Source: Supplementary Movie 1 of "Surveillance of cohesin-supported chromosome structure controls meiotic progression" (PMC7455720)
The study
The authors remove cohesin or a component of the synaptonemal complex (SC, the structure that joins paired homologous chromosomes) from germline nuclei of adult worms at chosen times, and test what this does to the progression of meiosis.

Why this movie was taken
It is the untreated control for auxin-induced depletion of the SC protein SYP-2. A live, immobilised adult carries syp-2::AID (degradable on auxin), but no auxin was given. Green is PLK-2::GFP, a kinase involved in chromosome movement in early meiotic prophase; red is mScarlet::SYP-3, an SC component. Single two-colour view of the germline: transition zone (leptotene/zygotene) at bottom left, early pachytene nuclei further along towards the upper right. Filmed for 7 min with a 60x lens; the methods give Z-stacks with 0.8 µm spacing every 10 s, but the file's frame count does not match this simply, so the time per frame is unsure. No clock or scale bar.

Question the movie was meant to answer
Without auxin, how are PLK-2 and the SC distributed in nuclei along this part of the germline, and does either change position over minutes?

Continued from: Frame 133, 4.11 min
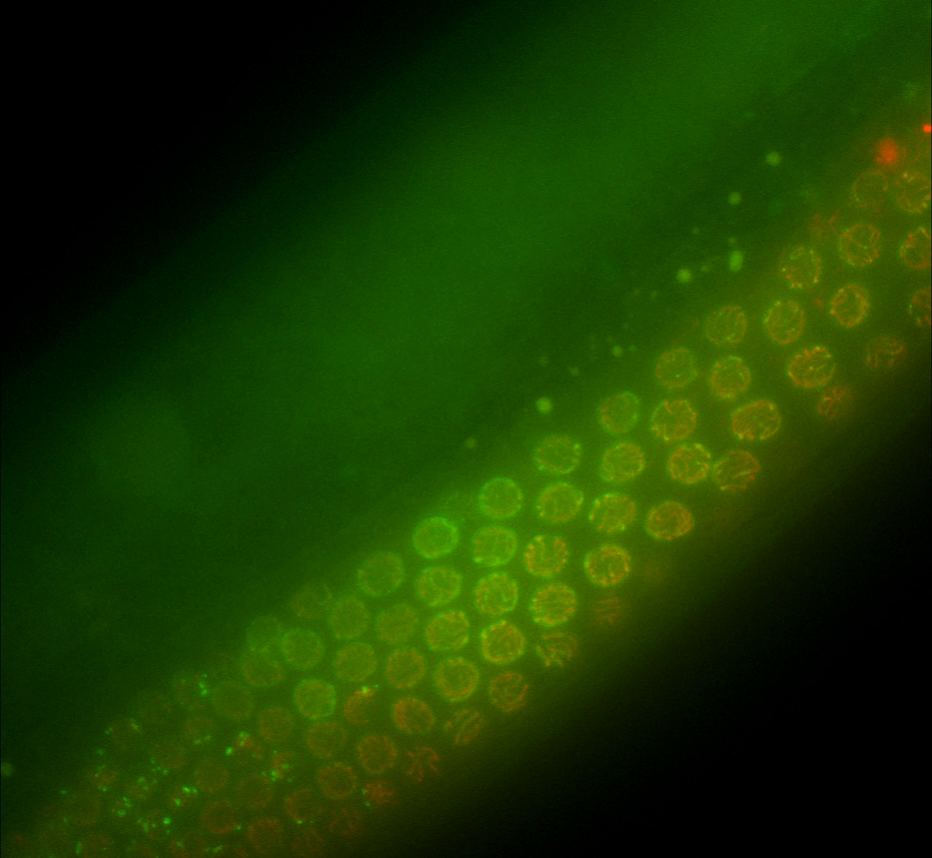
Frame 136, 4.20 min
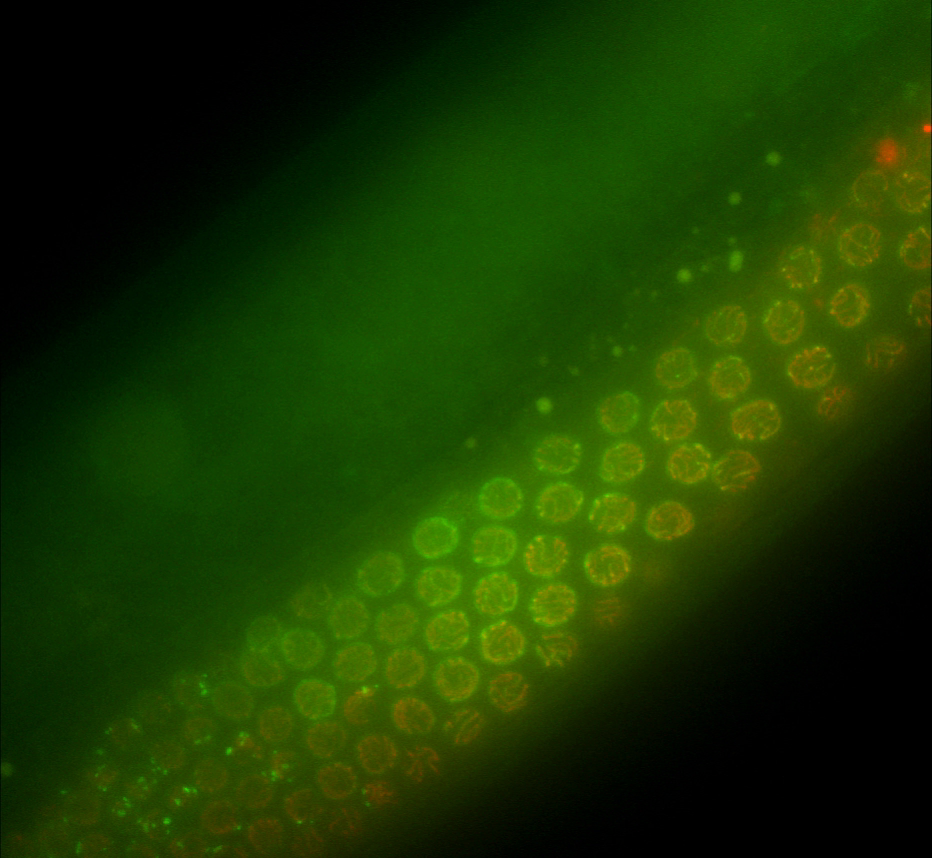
No nucleus visibly changes over this interval. Transition-zone PLK-2 foci keep their arrangement, early pachytene SYP-3 threads keep the same bends, and the lagging nucleus keeps its crescent, compact PLK-2 patch and small separate spot. As in the earlier standstill, this is one acquired time point shown repeatedly rather than a pause in dynein-driven movement.

The movie therefore advances in even steps of about 10 to 11 s, so the change in the last note, a second PLK-2 focus appearing in the outer-edge nucleus while pachytene threads hardly moved, took no longer than that. The interval itself adds no evidence about chromosome speed, or about whether PLK-2 and the SC are stable here.

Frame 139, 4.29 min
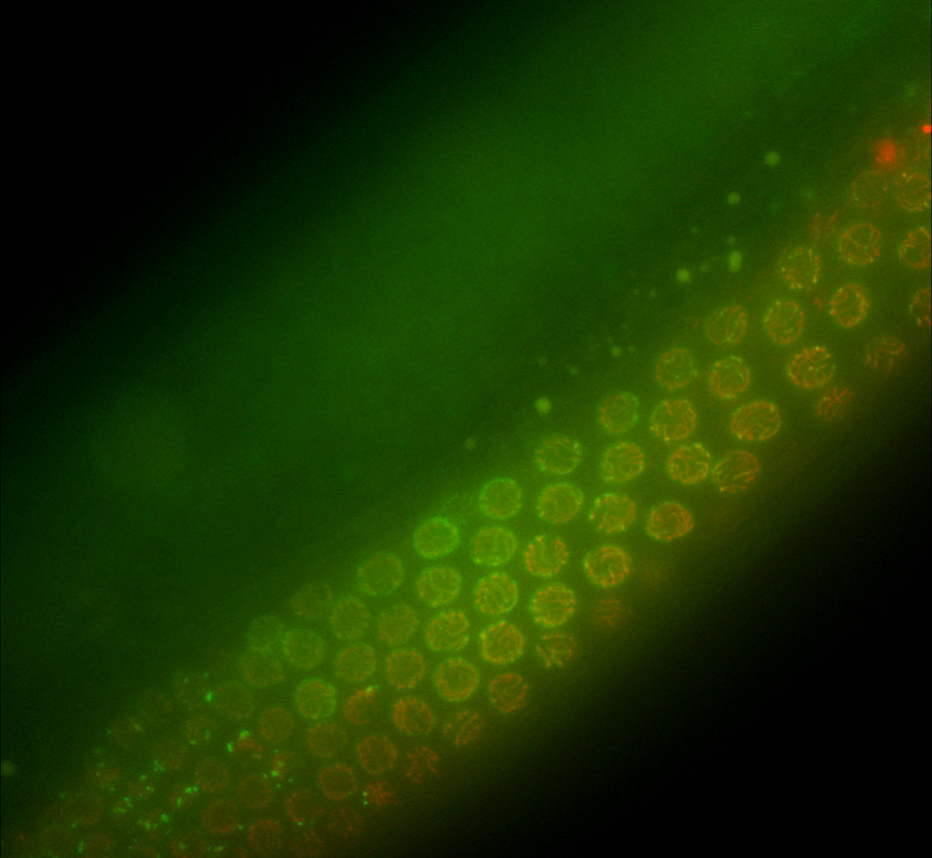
Chromosomes move again at the next time point, and again mostly in nuclei that still carry PLK-2 foci. In the transition-zone nucleus nearest the gonad's inner side, an elongated group of PLK-2 foci draws together into one bright, compact focus. In other work, SUN-1 aggregates repeatedly fuse and split, often within a minute (PMC2991264), so this looks like pairing centres coalescing, though overlap in depth could mimic it.

In the outer-edge nucleus beside the transition zone, the two PLK-2 foci are now both bright and distinct; they probably came into focus rather than being newly recruited. In the lagging nucleus, the small focus and the main patch come close together once more, and the SYP-3 crescent stays one-sided.

Early pachytene nuclei keep recognisable SYP-3 layouts, including a hooked interior thread and a U-shaped one, with slight changes near the outer edge that a grazing focal plane would exaggerate. PLK-2 there stays on rims and threads, so movement continues without a visible change of stage.

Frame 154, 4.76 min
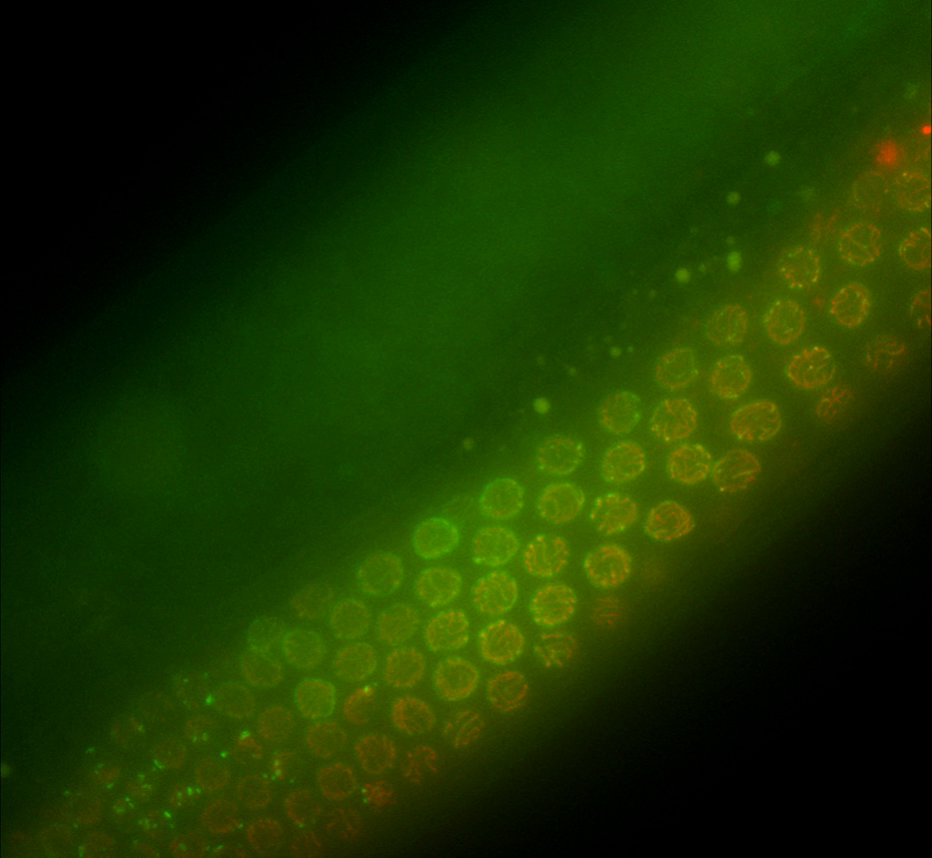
Synapsed chromosomes change little over these two time points, with no visible loss of SC. Nuclei at the outer gonad edge keep their hooked, looped and parallel SYP-3 threads, and a nucleus deeper in keeps its U-shaped thread, so bent chromosomes can hold their shape for some time. In other work, the worm SC behaves like a liquid crystal whose subunits can rearrange (PMC5268736), which could explain how it bends and still holds homologues together.

Transition-zone PLK-2 foci regroup again, while the compact focus nearest the gonad's inner side stays compact, so a coalesced group can last longer than one step. The two PLK-2 foci in the outer-edge nucleus beside the transition zone both persist, slightly dimmer and with small shifts.

The lagging nucleus keeps its SYP-3 crescent, and its small PLK-2 focus moves away from the main patch again, always at the same edge. Its pairing centres are probably jostling within a persistent cluster. No nucleus visibly switches its PLK-2 pattern.

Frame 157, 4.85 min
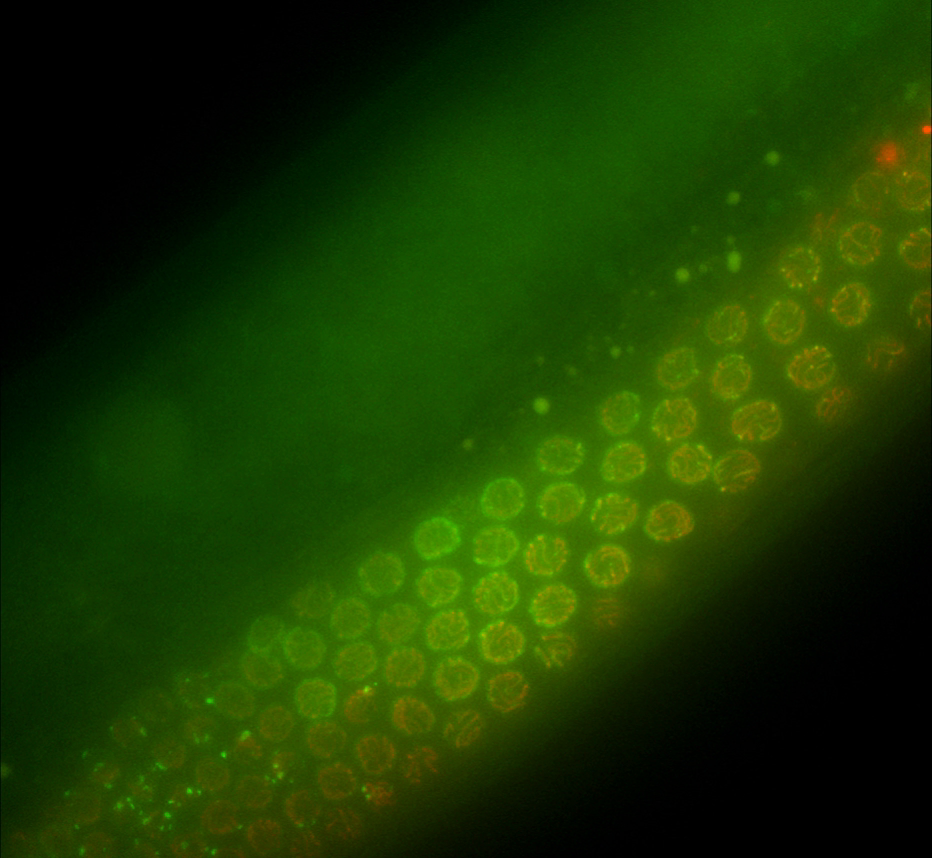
PLK-2 appears brighter across the whole field at this time point, but the gut brightens by a similar tenth or so, so the illumination rose rather than the kinase. This makes PLK-2 along pachytene threads easier to see: a deeper nucleus with a U-shaped interior SYP-3 thread shows PLK-2 along it, as it did earlier, so the SC-associated kinase stays with that chromosome rather than being shed from it.

The threads themselves hardly move. Hooked, looped, U-shaped and parallel SYP-3 layouts are all kept over the roughly 10 s step, and the small differences at the outer gonad edge are within what focus could cause.

Transition-zone PLK-2 foci regroup, with some short clusters giving way to more separate dots, consistent with pairing centres moving apart along the envelope. In the outer-edge nucleus beside the transition zone, the two PLK-2 foci shift relative to each other at the same side. The lagging nucleus keeps its crescent, its compact PLK-2 patch and a clearly separate small focus, so neither stage visibly switches pattern.

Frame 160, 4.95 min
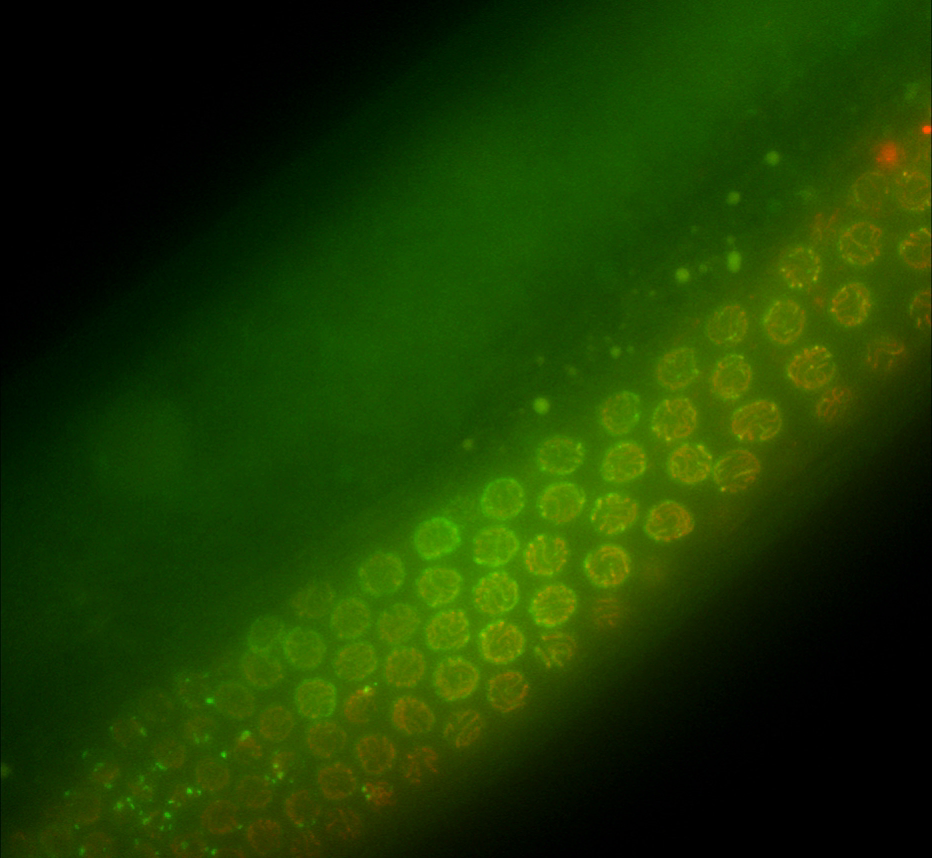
No nucleus visibly changes over this interval. The transition-zone PLK-2 foci keep their spacing, the U-shaped and hooked SYP-3 threads in early pachytene keep their curves, and the lagging nucleus keeps its crescent, its compact PLK-2 patch and the small focus beside it. Pairing centres in the transition zone were regrouping just before, so a simultaneous stop is unlikely; this third hold is again one acquired time point shown repeatedly.

The hold does offer a check on the earlier notes: with no new acquisition, the threads and foci look the same from frame to frame. The regrouping of foci between holds is therefore real or due to focus, whereas the overall rise in PLK-2 brightness that lasts through this hold is shared by the gut and has no biological meaning. The interval adds no independent evidence that the SC or PLK-2 distribution is stable.

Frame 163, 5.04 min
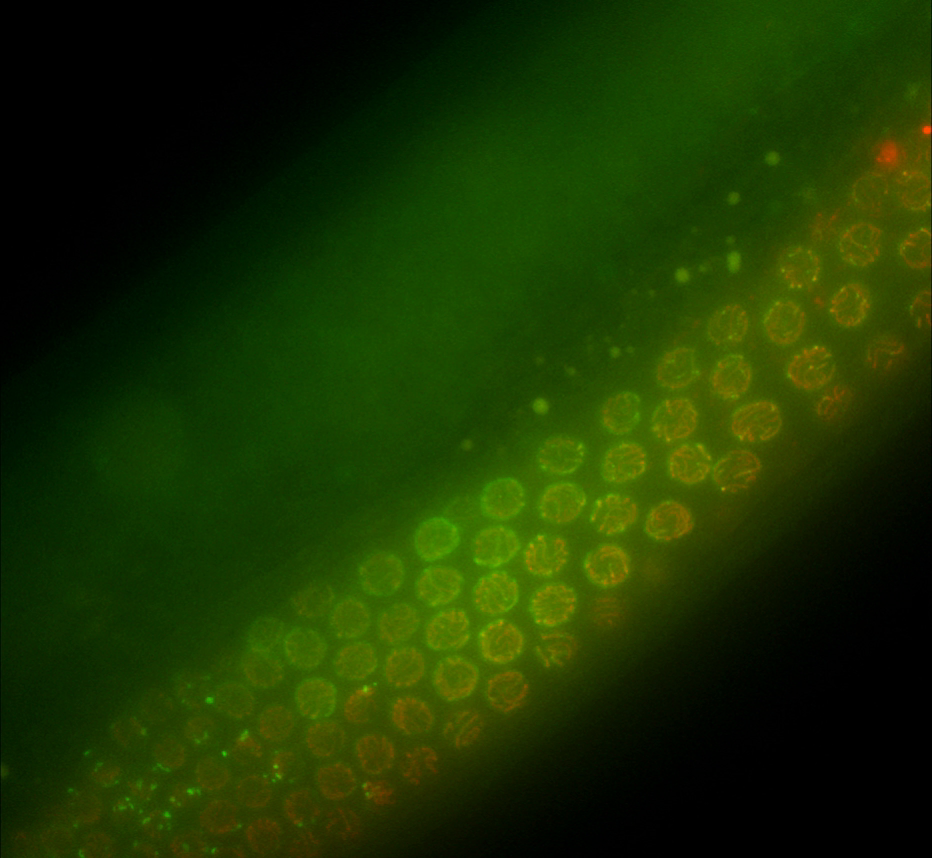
Chromosomes move again after the hold, but this step is small and early pachytene nuclei keep recognisable SYP-3 layouts. The U-shaped thread, the hooked thread in a deeper neighbour, and the arcs and parallel stripes at the outer gonad edge all persist with slight changes in curvature. Synapsed chromosomes therefore hold a bent shape across successive time points. Pulling on their envelope-attached ends is probably weak or intermittent at this stage, with crowding and the SC's own stiffness limiting each movement.

PLK-2 dims across the field because the illumination falls back to its earlier level, not because kinase leaves. In the transition zone, PLK-2 foci shift within their clusters, and some bright spots stay nearly in place, so not every pairing centre is displaced at each step. The outer-edge nucleus beside the transition zone keeps two PLK-2 foci close to its SYP-3 threads. The lagging nucleus keeps its crescent and edge PLK-2 patch, and pachytene PLK-2 remains on rims and threads.

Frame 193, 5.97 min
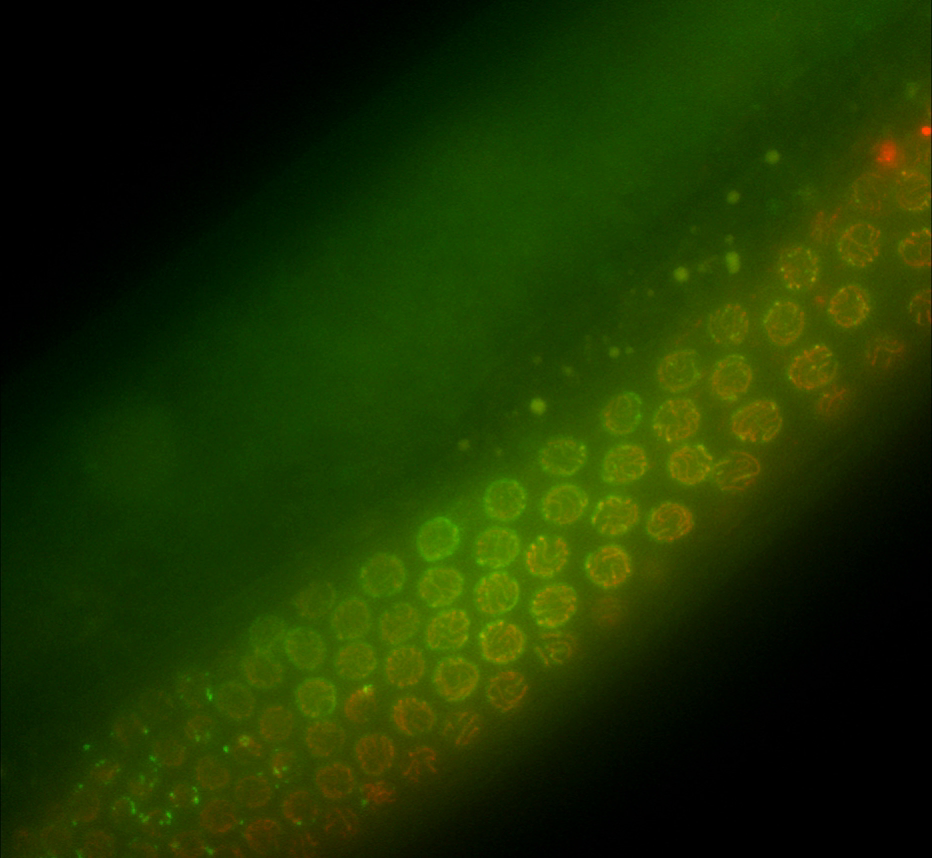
Pairing centres keep moving along the nuclear envelope, and their paths are easier to see over this longer interval. In the transition zone, scattered PLK-2 dots regroup repeatedly and end partly as short chains, some curving as if around a nuclear outline. In a nucleus near the gonad's inner side, a compact PLK-2 focus gives way to a streak along one edge. In the outer-edge nucleus beside the transition zone, two foci close up, part, and leave one clearly visible at the end. This fits foci sliding within the envelope, although several foci lining up or a focus shift could look the same.

In early pachytene, a nucleus at the outer gonad edge loses a loop from its SYP-3 pattern and is left with nearly parallel diagonal threads, while another with stripes fades almost out of focus. Rows on the gonad's inner side also keep creeping relative to the outer rows, so slow movement of the worm's body probably changes which level of each edge nucleus is seen. Deeper nuclei keep recognisable U-shaped and hooked threads for about a minute, so synapsed chromosomes can hold a bend.

The lagging nucleus's PLK-2 patch varies in shape but stays beside its SYP-3 crescent. No nucleus switches pattern, so the one-sided state lasts far longer than individual movements.

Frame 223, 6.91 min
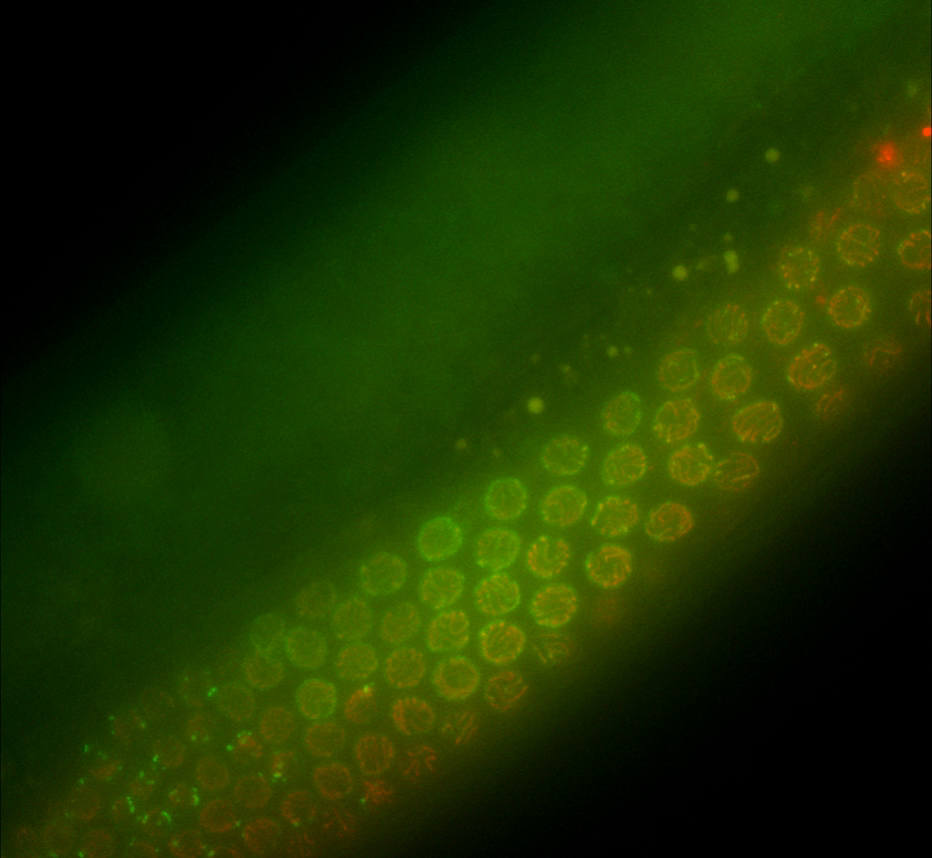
Synapsed chromosomes keep rearranging in more advanced pachytene too, still without visible loss of SC. In one nucleus there, a long, curved SYP-3 thread gives way to shorter diagonal threads, while most nuclei around it keep recognisable layouts, so chromosome movement within nuclei probably contributes. At the outer edge, remaining SYP-3 curves become fainter, straighter stripes, which is more likely a change of focus than SC disassembly.

Transition-zone PLK-2 foci regroup again, and the streak near the gonad's inner side becomes compact, so it was probably a passing arrangement of pairing centres. The outer-edge nucleus beside the transition zone keeps a bright focus at one side. The lagging nucleus keeps its crescent and edge PLK-2 patch.

Across about seven minutes, then, pairing-centre foci are rearranged many times over, whereas most pachytene nuclei can still be recognised by their SYP-3 threads. Inner rows have crept by up to half a nuclear diameter relative to outer ones, probably as the worm's body shifted. PLK-2 stays in foci before extensive synapsis and on rims and threads after it. This is the baseline for SYP-2 depletion; by itself it cannot show that the SC maintains the later pattern.

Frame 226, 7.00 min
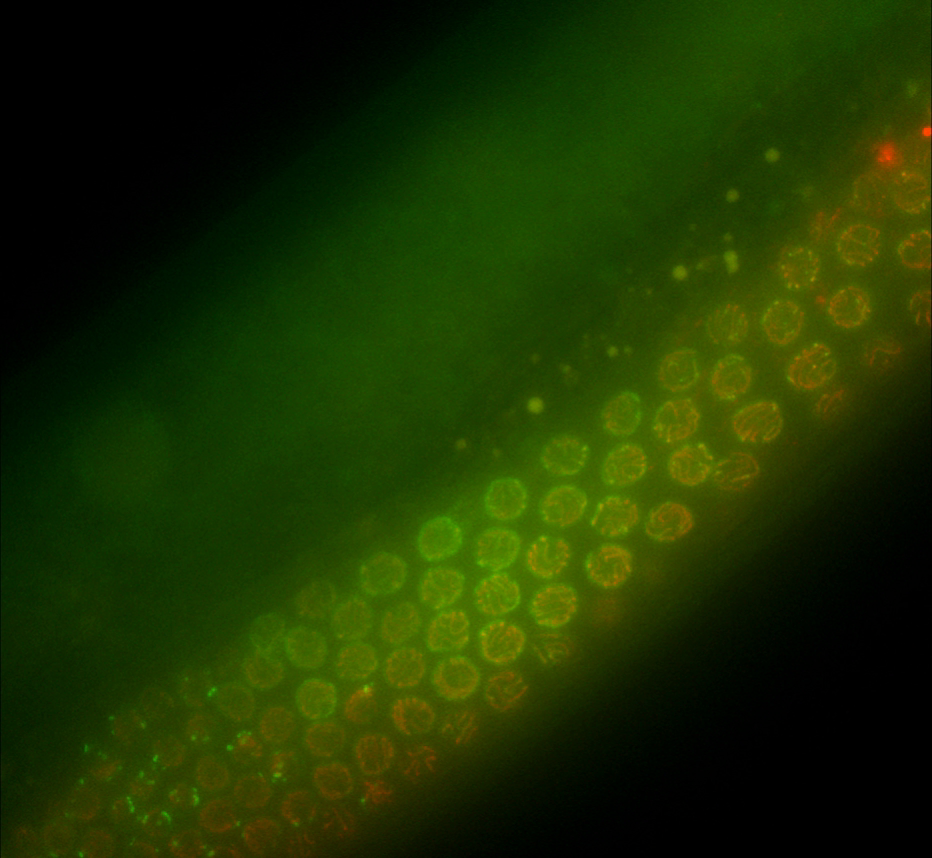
No nucleus visibly changes over this last interval. Transition-zone PLK-2 foci keep their arrangement, SYP-3 threads in pachytene keep their bends, and the lagging nucleus keeps its crescent and edge PLK-2 patch. As in the earlier holds, nuclei at different stages are unlikely to stop together, so the movie probably ends on one acquired time point shown repeatedly rather than on a halt in chromosome movement.

This hold therefore adds no independent evidence of stability. The baseline rests on the preceding minutes, in which foci and threads were rearranged repeatedly while PLK-2 stayed mainly in foci before extensive synapsis and on rims and threads after it. If losing SYP-2 brought PLK-2 back into mobile foci in pachytene nuclei, that would stand out against this control, but nothing here shows whether it does.

